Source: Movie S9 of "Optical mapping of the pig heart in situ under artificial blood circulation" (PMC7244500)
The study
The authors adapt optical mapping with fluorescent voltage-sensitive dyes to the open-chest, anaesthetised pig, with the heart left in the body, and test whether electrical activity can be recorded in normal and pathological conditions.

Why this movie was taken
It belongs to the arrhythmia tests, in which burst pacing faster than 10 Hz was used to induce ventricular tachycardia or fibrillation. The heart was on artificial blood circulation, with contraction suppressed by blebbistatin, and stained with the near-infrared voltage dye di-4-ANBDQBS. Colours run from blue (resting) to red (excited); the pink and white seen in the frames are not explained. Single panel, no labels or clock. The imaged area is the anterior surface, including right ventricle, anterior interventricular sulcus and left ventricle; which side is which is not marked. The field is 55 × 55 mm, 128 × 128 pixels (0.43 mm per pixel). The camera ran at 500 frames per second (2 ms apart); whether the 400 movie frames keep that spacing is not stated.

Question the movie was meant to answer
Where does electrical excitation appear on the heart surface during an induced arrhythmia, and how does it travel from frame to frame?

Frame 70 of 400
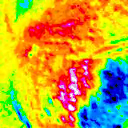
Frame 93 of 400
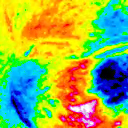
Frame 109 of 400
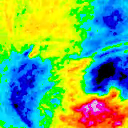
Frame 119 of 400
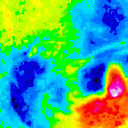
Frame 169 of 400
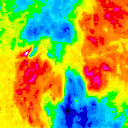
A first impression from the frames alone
The pivot may be the corner of an L-shaped line of poor coupling, not a point. Seen: the same narrow borders separate active from resting muscle with opposite polarity about half a cycle apart. Along the pocket's flank, the central side is active and the outer side rests in frames 80-93, 206-217 and 343-351. The reverse holds in 137-149, 263-274 and 388-389. Along the lower step, muscle above is active and muscle below rests in frames 172-183 and 320-331. The reverse holds in 109-126, 240-252 and 375-377. The voltage step stays steep over a few millimetres, and both borders recur in nearly the same place each cycle. Established: any rotating wave has out-of-phase sides, but uniform muscle should concentrate this near the tip. In clinical mapping, lines of block show double potentials. Inference: the two slow stretches described separately in the notes may be arms of one poorly coupled structure about a centimetre long, such as fibrosis, an abrupt fibre change or a vessel cleft. The wave would turn around its end. This would make concrete the authors' suggestion of a possibly anatomical obstacle.

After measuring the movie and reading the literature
Heart wave circles one blocked line, not an L
In three beats of one pig-heart recording, the re-entrant wave circles a line about 8 to 12 mm long where conduction is delayed or blocked, while the second "border" of the proposed L is a strip of slow muscle that the wave crosses on every beat.

The reader saw two borders meeting at the pivot of the re-entrant wave and proposed two arms of one L-shaped, poorly coupled line. The tests that would decide cause, slow pacing of the same field and histology, cannot be run from this movie. What can be tested is whether both borders behave as lines.

They do not. The lower border is a real discontinuity. Activation was delayed by at least 40 ms across it in 17 of 23 column-beats, by 87-126 ms near its right end, and by only 19-42 ms at its left end. The clear part is about 8 mm long. Pixels with two upstrokes per cycle trace one strip 11.8 mm by 1.1 mm, present in 3 of 3 cycles, though overlap with the truncated last cycle falls to 61%. A simulated point rotor with the same waveform and blur gives a patch of 2 px extent at most. The reader was therefore right that the pivot is more than a point. The double upstrokes themselves may be optical mixing of the two sides.

The flank is slow muscle. The hot edge travels 9.9 mm in 90 ms. In 22 of 22 complete row-beats no 2-px step reached 40 ms. A single time-shifted trace beat a mixture of both sides in 112 of 112 pixels, while the same contest on a simulated blurred step chose the mixture in 49 of 49. The speed is about 7-9 cm/s, slower than rotation alone predicts farther than about 5 mm from the tip. Recovery intervals are similar to the neighbours' in two rows but shorter in a third, so recovery may contribute. Intramural spread is not excluded.

Together the times draw one loop: across the slow flank, left above the line, around its left end, right beneath and up through the pocket. The wave passes through the flank and does not turn around it.

Paced movies S2 and S6 show no comparable line outside distorted patches, but may be other hearts; S8 was not measurable. Structural and functional origin are about equally likely on three beats.

The source paper already reports re-entry around a possible stable anatomical obstacle with crowded isochrones. The parts I read give no length, double upstrokes or flank speed; Fig. S7 could not be opened. Its bent OAPD50 line changes between beats and has no match in my APD50 map. Singularities on block lines are known in rabbit hearts, block lines with slow limbs in infarct circuits. This is a modest refinement of a known kind.

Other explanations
(1) L of poor coupling (reader): lower arm fits; flank fails as a line (0 of 22 row-beats with a jump of 40 ms; 0 of 112 pixels better as a mixture). A weaker form, one lesion severe along the line and diffuse under the flank, is not excluded: 0.15-0.2. (2) Point rotor in uniform muscle: fails the null for the line, and the flank stays 2-3 times slower than 1/r beyond about 12-16 px: 0.05. (3) Functional linear-core rotor giving the same line: 0.4; not distinguishable without pacing. (4) Double upstrokes are optical or smoothing mixture: probably much of what is seen inside the 1 mm strip (mixture better in 17 of 24 line pixels, single shifted trace better in 7; medians 0.945 and 0.93), so they do not prove uncoupled fibres; the abrupt delay does not depend on them. (5) Intramural or oblique spread making the flank look slow: about 0.2, untestable from the surface. Rivals 3-5 can hold together with one line plus a slow limb.

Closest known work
Nearest: PMC7244500 (source, opened), same data, re-entry about a possible obstacle with crowded isochrones. What is left as new is small: the obstacle resolved as one line with a tapering left end, and the flank shown to be a slow limb and not a second arm. PMC8494009 (opened, passages): rabbit VT optical maps with singularities lying on conduction-block lines that persist; same pattern, other species, isolated heart. PMC5874259 (opened, passages): source-sink mismatch giving functional block lines and slow conduction in VT circuits of infarct border zone; electrodes. PMC12681017 (opened, passages, review): swine post-infarct circuits (Anter 2016) with slowing where the front curves at isthmus ends; chronic scar, catheters. PMC7698624 (opened, passages): same group's commentary, no new analysis. PMC4533242 (abstract only): model of a unidirectional block line.

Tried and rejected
Hilbert phase alone (smears the line; activation times used). Steep colour step as evidence of poor coupling on the flank: a slow front is steep in space anyway. Double upstrokes as proof of uncoupled fibres: optical mixing is enough within the strip. Double upstrokes near (45,105), at the oblique bands and at upper left: low-amplitude or edge regions, not interpreted. Some single-beat measures failed (rise times above 200 ms; 2-px flank jumps of 37-61 ms in the truncated third cycle); the anchored per-beat count in a check found none of 40 ms or more, but 36 ms in one row next to the line (row 90), and it covers only the 22 row-beats that were complete.

